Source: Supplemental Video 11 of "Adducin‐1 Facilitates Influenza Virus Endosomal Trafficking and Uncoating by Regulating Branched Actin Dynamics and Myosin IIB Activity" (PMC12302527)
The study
The authors knock out ADD1 in cultured cells and use live imaging, virus tracking and biochemistry to ask what it does for the actin cytoskeleton, vesicle transport and the early steps of influenza infection, including opening of the viral capsid.

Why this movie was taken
Myosin IIB is a motor protein that binds actin filaments and generates force on stress fibers. This is a FRAP (fluorescence recovery after photobleaching) experiment in human A549 lung epithelial cells expressing GFP-myosin IIB (green, the only marker). Left panel: wild type (WT); right panel: ADD1 knockout (ADD1-KO). The description mentions no virus. A white box is drawn in each panel, probably the bleached region, though this is not stated. Cells were imaged before and after bleaching, 21 frames over about 323 s, 17 s apart after the bleach; a printed clock runs from 00:00:00 to 00:05:20. Scale bars 5 µm.

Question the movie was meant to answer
How does GFP-myosin IIB fluorescence behave after bleaching in each cell type, and does it differ between them?

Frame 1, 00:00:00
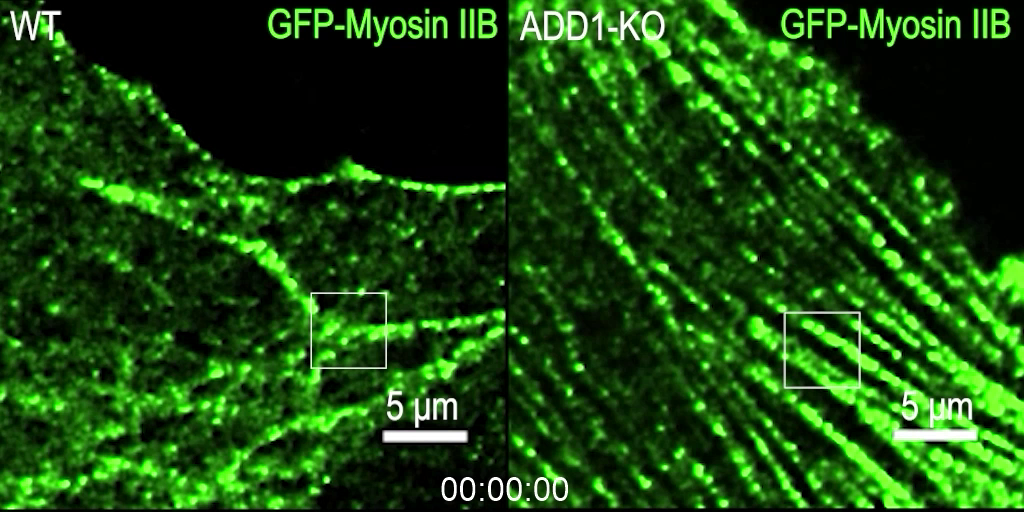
Each A549 cell holds myosin IIB in two linked pools: soluble molecules in the cytoplasm, and bipolar filaments of a few dozen molecules that pull antiparallel actin filaments past one another. In stress fibers these filaments sit between actin crosslinker-rich zones, which gives the beaded GFP-myosin IIB rows seen in both cells. Molecules join and leave the filaments continually, and heavy-chain phosphorylation is known to promote their release. Bleaching one patch of fiber tests that exchange: the signal returns only as unbleached myosin arrives, so its rate and extent report turnover. ADD1 caps actin barbed ends, so its loss could alter turnover indirectly, through the actin that myosin grips.

Both boxes still contain bright myosin, so this is probably the pre-bleach state. The wild-type cell carries few bundles: a curved one meets straighter ones at the boxed junction, a thin line of myosin follows the concave free edge, as in edges under tension, and many puncta lie between. The knockout cell is packed with long, parallel beaded fibers, several crossing its box. That fits more or better aligned contractile bundles without ADD1, but one cell of each kind cannot establish it, and a static pattern says nothing yet about exchange.

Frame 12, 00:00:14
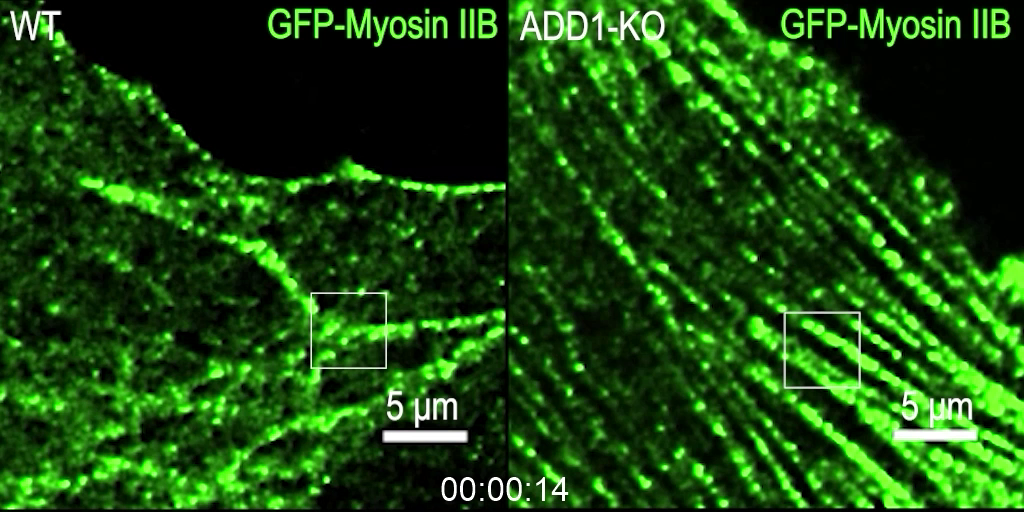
Myosin IIB is still shown in its pre-bleach state in both cells, and no bead, punctum or patch of haze differs from the start. Soluble molecules and small assemblies in a living cell would not hold that still for 14 s, so one acquired image is most likely being held on screen. The boxes are still unbleached, which makes this the baseline against which any later loss can be judged, but it is a single sample rather than a demonstrated steady state.

Even a truly steady pattern would not mean the myosin is immobile. If molecules join and leave each filament at equal rates, its brightness stays constant while its members are replaced, and only bleaching can expose that. Nor would it mean the fibers are relaxed, because balanced tension moves nothing. So nothing yet separates the two genotypes in myosin dynamics.

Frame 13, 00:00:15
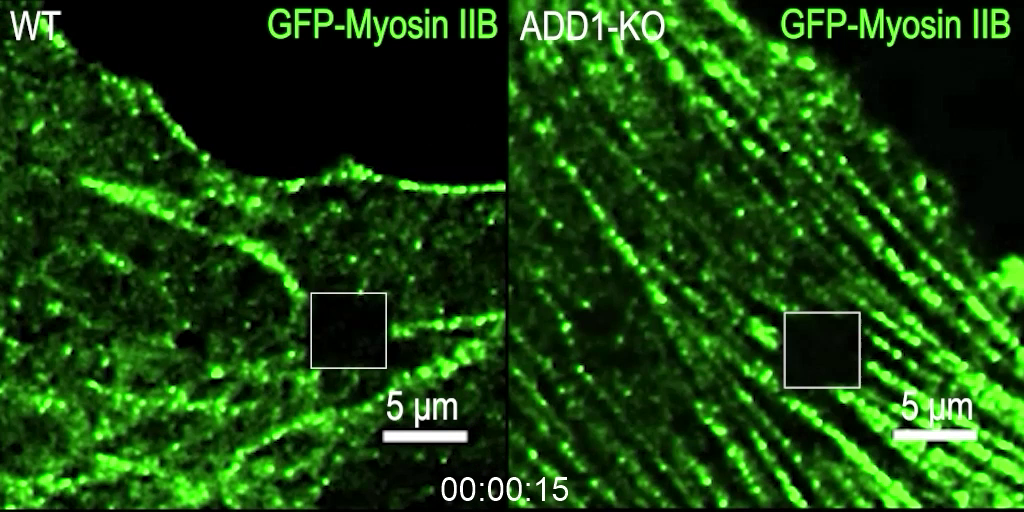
Bleaching has switched off the GFP on myosin IIB inside both boxes, about 4.5 µm wide, confirming that they are the bleached regions and the earlier image the baseline. The motors themselves are probably still there, but dark. Beaded fibers stop sharply at the box borders without clearly springing back, as they might if the laser had cut a tense fiber.

The cytoplasmic haze between fibers is gone too, so bleaching reached the soluble pool as well as the filaments. Any early return should come mostly from diffusing myosin; beads should brighten later as unbleached molecules join filaments. Each box keeps less than a tenth of its starting signal, which makes recovery easier to compare.

Outside the box, many wild-type puncta have changed and the tip of the curved bundle is dimmer. This is the next acquired image, not one taken a second later, so remodeling over the unknown pre-bleach interval, bleaching light reaching just past the border or a focus shift could each contribute.

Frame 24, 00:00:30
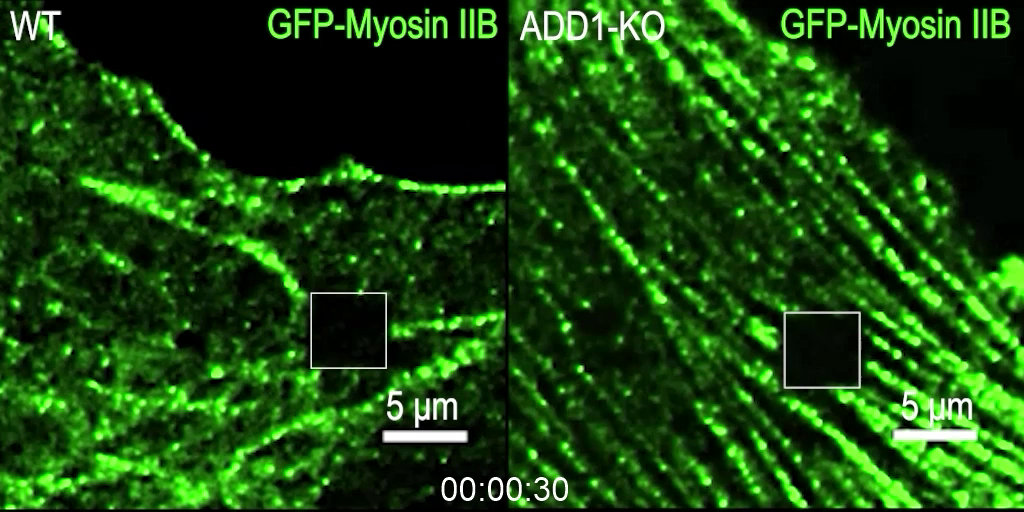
Neither cell shows any return of GFP-myosin IIB in its box, but this stretch probably cannot test recovery. Even the faint puncta outside the boxes, which should flicker with diffusion and noise, stay the same throughout. With acquisitions 17 s apart, the movie is most likely holding one post-bleach image while the clock runs on. So the dark boxes show the state just after bleaching, not 15 s of stalled exchange in either genotype.

Soluble myosin could probably cross a 4.5 µm box within seconds to tens of seconds, so the next acquired image may show haze returning before beads.

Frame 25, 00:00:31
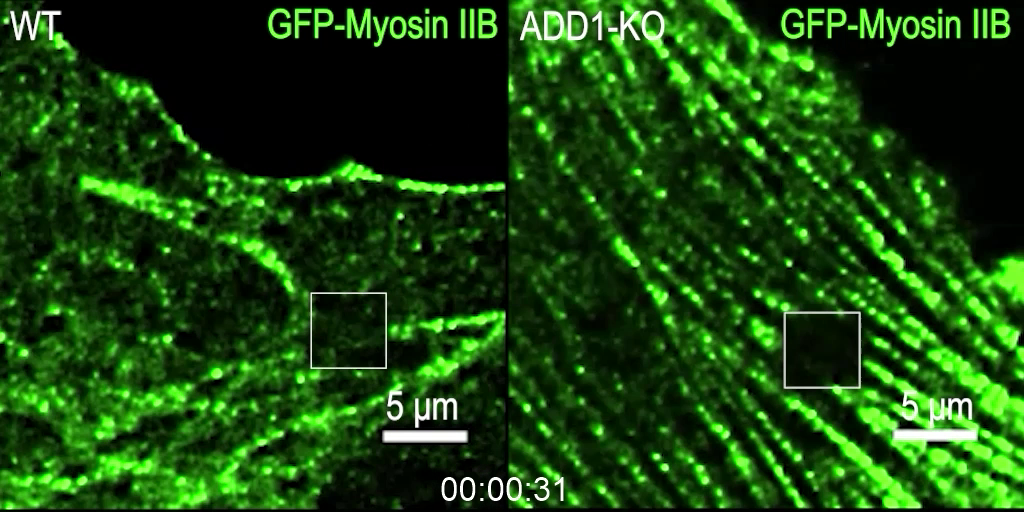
Unbleached myosin IIB has begun to re-enter the wild-type box, where a weak haze with a few faint specks and thin strands replaces the near-black patch. The knockout box has changed less and shows at most a trace of haze. Neither cell has rebuilt bright beads there. This looks like a newly acquired image, so the gain probably took about 17 s, not the one second on the clock.

Haze before beads fits soluble myosin diffusing in first; the wild-type specks could be early joining of filaments, or small filaments moving in. If the knockout's lag persists, more of its myosin may be held in stable fibers, leaving less soluble myosin to arrive. One time point cannot establish that.

Outside the boxes, wild-type puncta and the looser meshwork have rearranged while the curved bundle persists. The knockout's fibers keep their paths, but some beads brighten or dim, through exchange or slight focus drift.

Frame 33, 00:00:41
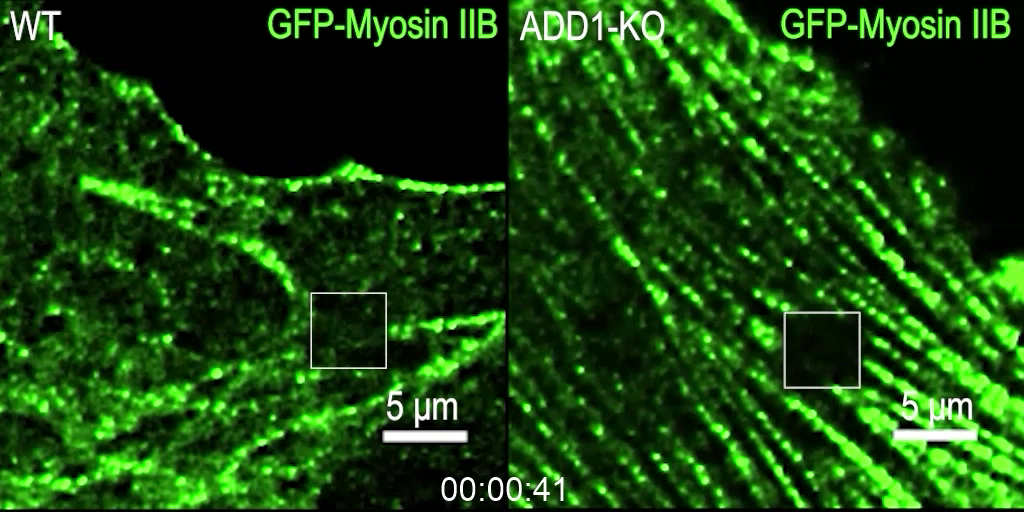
Myosin IIB shows no further recovery in either box, and this stretch probably cannot reveal any. The wild-type box keeps the same weak haze and faint strands, the knockout box stays nearly dark, and even the small puncta outside the boxes, where soluble myosin and short filaments should shift within seconds, repeat unchanged. That supports the earlier reading that each acquired image is held for about 16 s of clock time, so the wild-type lead still rests on a single post-bleach sample.

The next real sample should come near clock 00:00:47. If the wild-type strands then gain beads along the paths of the bleached fibers, that would point to unbleached myosin joining filaments on surviving actin; a uniform rise in haze would point mainly to diffusion. In the knockout, haze catching up without beads would suggest slow filament exchange rather than a shortage of soluble myosin.

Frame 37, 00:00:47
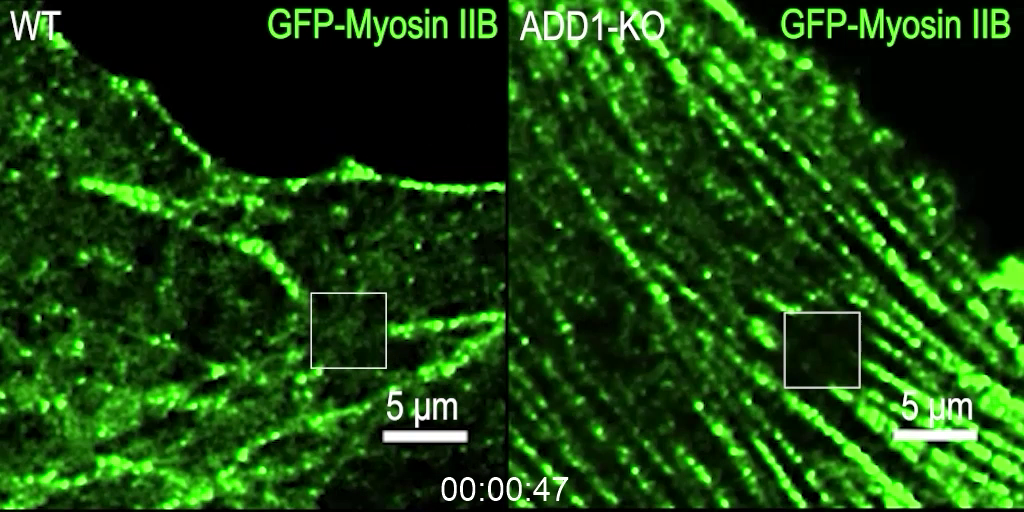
Myosin IIB keeps re-entering the wild-type box, mostly as diffuse or finely grained signal rather than rebuilt fibers. The haze there is about a third stronger and nearly as bright as the cytoplasm toward the free edge, but the faint strands have not become beaded rows, and the bundle on its right still ends at the border. This fits soluble myosin, perhaps with small filaments, diffusing in, with little visible joining to the bleached fibers. The knockout box has regained only about a tenth of its lost signal, against three tenths in the wild type. Its former gaps between fibers are already most of the way back to their starting level, so most of what is missing lies on the bleached fibers themselves. That points toward slow joining to filaments, though a small soluble pool could also limit it.

The pattern changes only at this image, as the 17 s interval predicted. Outside the knockout box, fibers keep their paths, but some thick beads thin or split into finer rows. If that is not a focus shift, myosin on these fibers is still rearranging, so slow recovery need not mean a frozen array.

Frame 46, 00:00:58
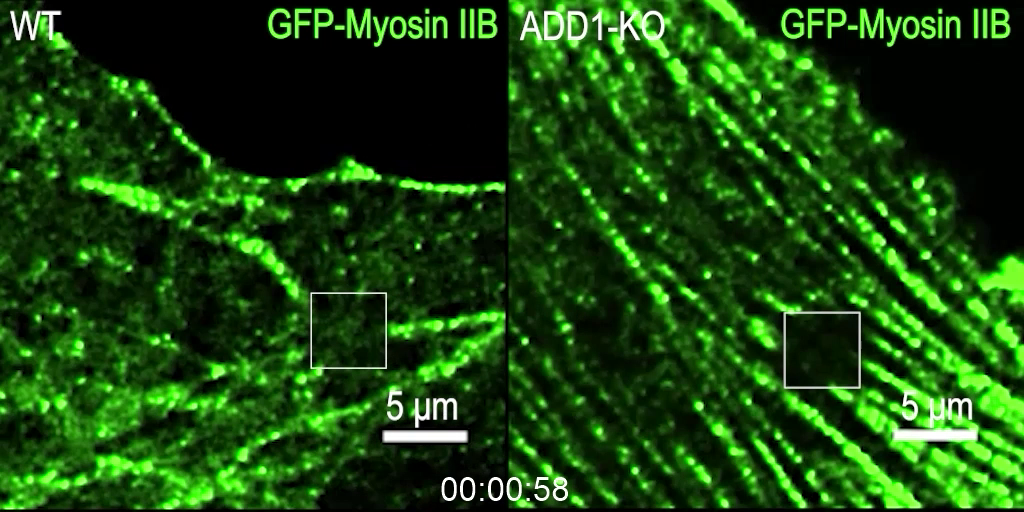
Myosin IIB shows no new exchange in either cell: the wild-type box keeps its fine haze without beaded rows, the knockout box stays nearly dark, and even single puncta between the knockout's fibers repeat unchanged. Small myosin assemblies in a living cell would not all hold that still for 11 s, so this is most likely the 00:00:47 image held on screen. It adds no recovery time point, and the wild-type lead still rests on two post-bleach samples.

The next real sample is due near 00:01:03. Soluble myosin has probably had time to spread across most of a 4.5 µm box by now, so later gains should depend increasingly on molecules joining filaments. If the knockout box remains dark then, slow diffusion alone becomes a less likely explanation, and a small soluble pool or slow release from the neighbouring fibers a more likely one.

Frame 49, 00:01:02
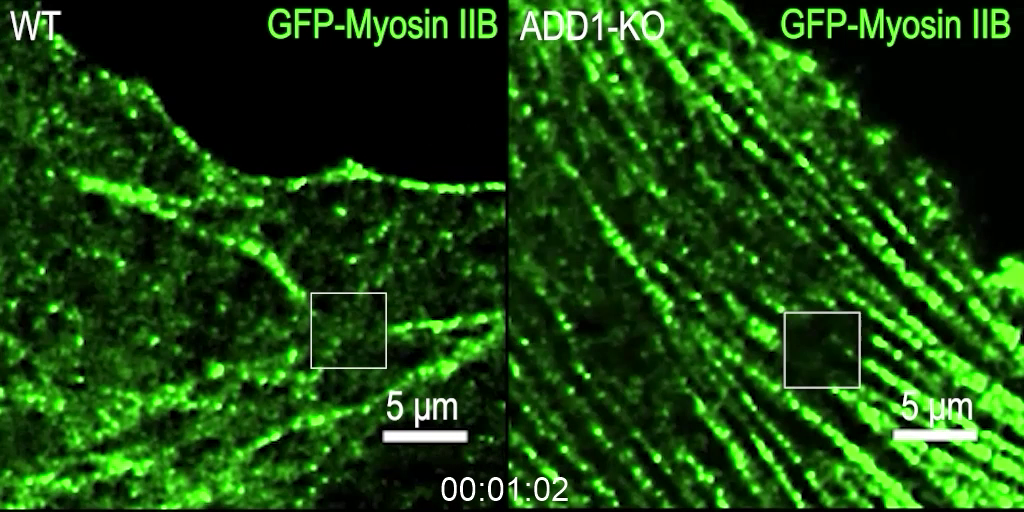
Wild-type myosin IIB has regained about two fifths of the signal it lost, without rebuilding its bundles. This new sample, about 50 s after bleaching at the stated 17 s interval, shows a grainier box, now slightly brighter than the cytoplasm toward the free edge, with a few brighter specks but no beaded row linking the bundles on either side. The specks could be small filaments assembling in place or drifting in. The knockout box has regained less than a fifth. Its former gaps between fibers are back to their pre-bleach level, and two specks lie on the path of a bleached fiber, near the border facing the dense fibers. Soluble myosin has therefore probably spread through the knockout patch, and the deficit is on the filaments. Slow release from neighboring fibers, or few molecules free to join, explains that better than slow diffusion does.

Outside the wild-type box, most small puncta have changed position or vanished within one interval, while the curved bundle keeps its course and most of its beads. Wild-type myosin therefore seems to include mobile small assemblies alongside longer-lived bundles. The knockout's fibers keep their paths, with local changes in bead brightness.

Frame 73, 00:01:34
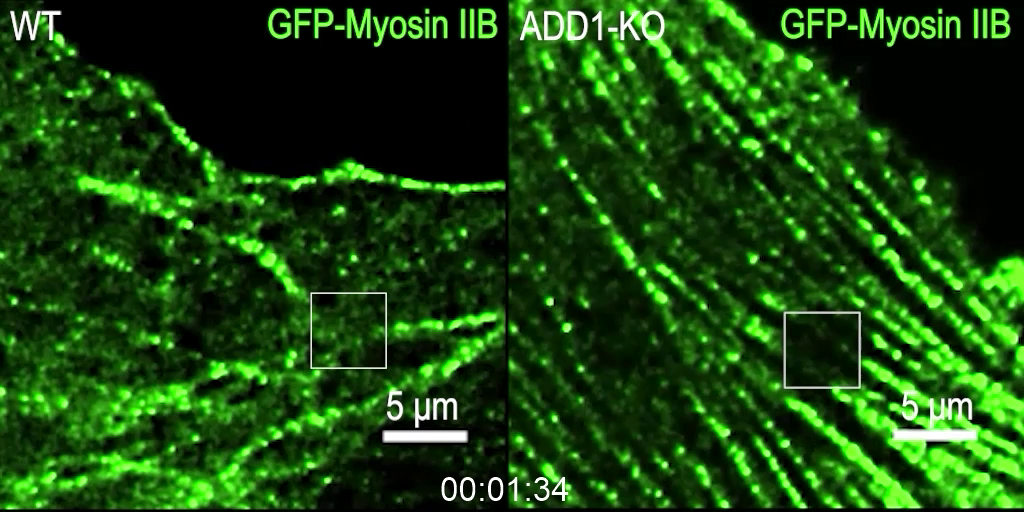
Wild-type myosin IIB has regained about half of the lost signal in the bleached patch but has still not rebuilt the bundles. Across two new samples, to about 85 s after bleaching, the box's fine haze evens out and is slightly brighter than the cytoplasm toward the free edge, while the fibers on either side remain unconnected. Areas off the old bundle have returned to their starting brightness, so the remaining deficit lies along the bundle's path and is mostly filamentous myosin. The specks seen earlier did not grow into beads.

The knockout box stays at about 15% of its lost signal, and its two earlier specks are gone without leaving lasting beads. Its haze matches the pre-bleach gaps between its fibers, as if the soluble pool has equilibrated while the fibers exchange slowly. Low expression or a thin cell could make that haze weak, but would not by itself confine the deficit to the fiber paths.

Outside the box, the knockout's fibers keep their paths as beads regroup and puncta between them thin out, through local turnover or a focus shift. The wild-type curved bundle separates into more distinct clusters, so unbleached bundles are probably also rearranging.

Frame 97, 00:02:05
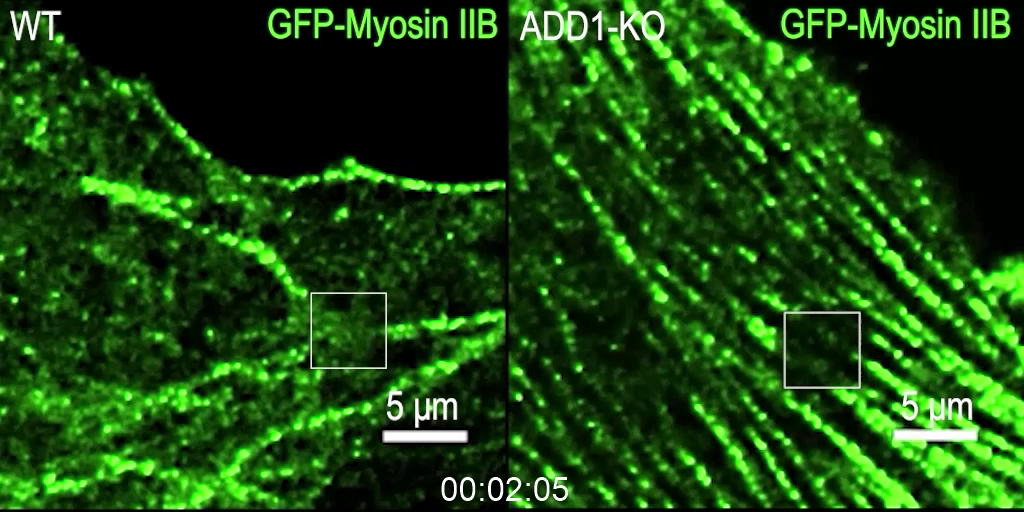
Wild-type myosin IIB is now probably returning as small filaments as well as soluble molecules. The first of two new samples shows brighter specks clustered in the box; in the second, about 120 s after bleaching, a mottled patch there makes the box about one and a half times as bright as the cytoplasm toward the free edge. Diffusion alone should not raise it above its surroundings, although a thicker region could. Around three fifths of the lost signal is back. The specks do not yet form a beaded row, so small filaments could have assembled on surviving actin or moved in from the bundles that reach two sides of the box.

Outside it, beads fill in along a sparse stretch of the wild-type curved bundle, while a short beaded row beneath it disappears within one interval. Myosin may be shifting into more continuous bundles, although a focus shift could contribute.

The knockout box is back to only about a fifth of its lost signal, but its few faint specks lie mostly on the paths of the two bleached fibers, while the gaps between stay at their starting level. Myosin is probably joining those fibers slowly. Dense beaded fibers border the box, so abundant myosin nearby is not enough for rapid recovery, which favors slow release from them; scarce soluble myosin remains possible.

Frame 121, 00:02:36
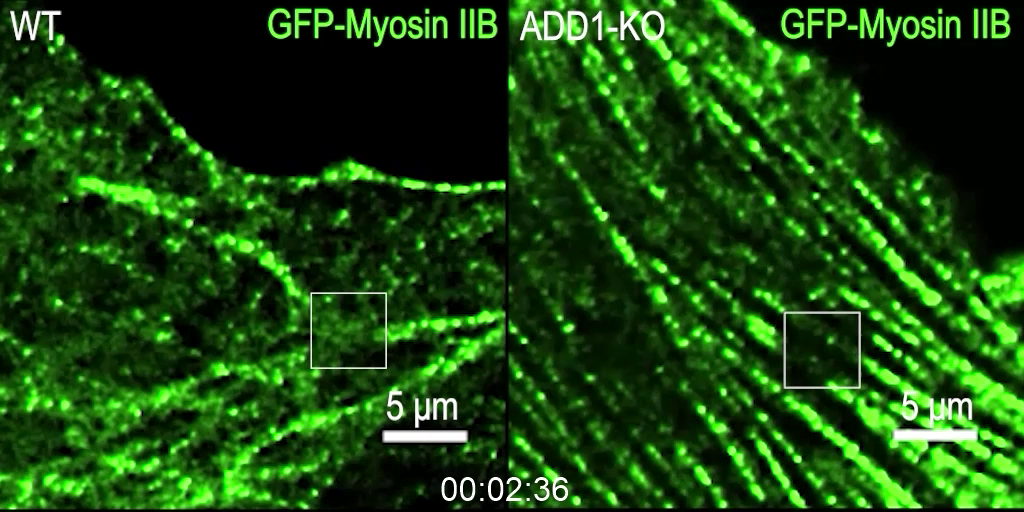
Wild-type myosin IIB in the bleached patch hovers around three fifths of the lost signal, while small assemblies come and go there without rebuilding a bundle. In the first of two new samples, specks brighten on the side of the box facing the curved bundle; in the second, about 150 s after bleaching, they soften into mottled haze. The specks are therefore more likely short-lived small assemblies, or filaments moving through focus, than stable additions to actin. The patch stays clearly brighter than the cytoplasm toward the free edge, so some of the haze is probably unresolved short filaments.

The wild-type curved bundle thins in places in the second sample but keeps its course and most of its beads. Its filaments therefore last much longer than the specks in the patch.

The knockout box reaches just over a fifth of its lost signal, and most of its few faint specks again sit on the paths of the bleached fibers. Its bordering fibers stay bright and keep their paths, while beads along them regroup, so the array is not frozen. Rearrangement within fibers evidently does not refill the bleached stretches quickly, consistent with slow release or scarce soluble myosin.

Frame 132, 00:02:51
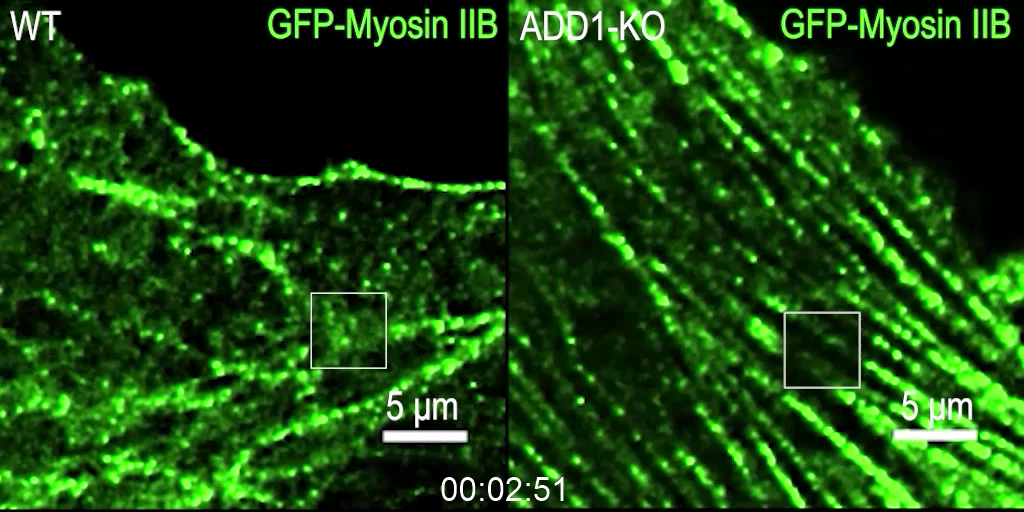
Wild-type myosin IIB is again gathering into small assemblies inside the bleached patch, bringing the return to about three quarters of the lost signal. In the one new sample, about 170 s after bleaching, the even haze gives way to clustered specks that form a short, irregular strand through the half facing the curved bundle. Over the same interval, the curved bundle's end beside the box thins. Myosin could have moved from that end into the patch, or filaments could have come apart there while others assembled nearby; 17 s sampling cannot separate these, and a focus shift could contribute. Earlier specks dissolved within one interval, so this is not yet a rebuilt fiber.

The knockout box keeps about a quarter of its lost signal, and its specks now look like short streaks on the paths of the bleached fibers, with the gaps between still at their starting level. That fits slow filament exchange on actin that survived bleaching. Its bordering fibers remain bright, while several fibers farther away look dimmer and less sharp, probably through focus. The genotype difference persists.

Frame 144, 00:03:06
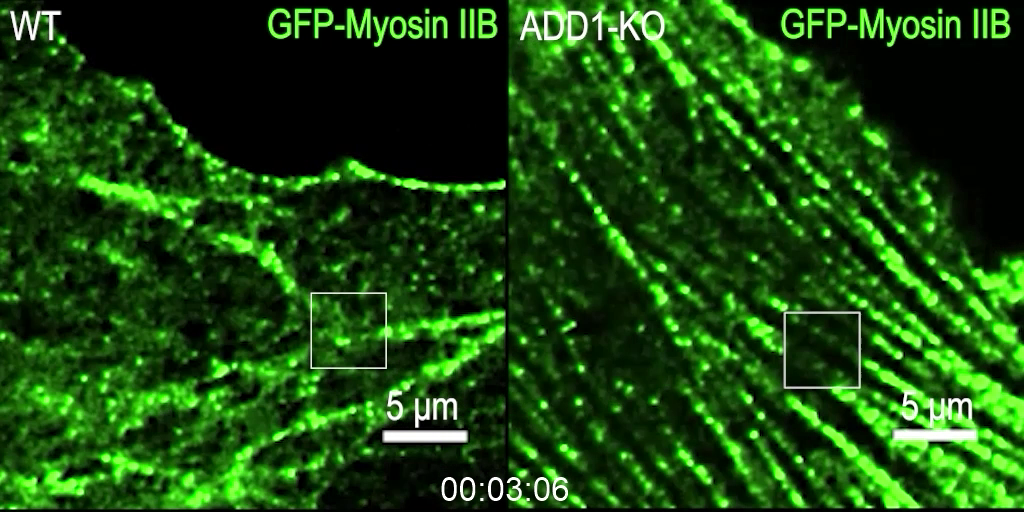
Wild-type myosin IIB is still reorganizing inside the bleached patch without settling into a fiber, while the total holds at about three quarters of the lost signal. In the one new sample, about 190 s after bleaching, the irregular strand facing the curved bundle breaks up into mottled haze, leaving a few brighter specks roughly in line with the straight bundle that ends at the opposite border. They could be filaments joining surviving actin along the old bundle path, but earlier specks lasted only one interval.

The curved bundle's end beside the box partly brightens again while the patch keeps its signal. Local exchange or a focus shift fits that better than transfer of its myosin into the patch. Farther from the box, a beaded bundle loosens while the straight one becomes brighter and more continuous.

The knockout box holds about a quarter of its lost signal, almost all of the gain on the bleached fiber paths. Several fibers away from it look brighter and more sharply beaded again, so their dimming was probably focus rather than imaging bleaching. Its bleached stretches are refilling, but much more slowly than the wild-type patch.

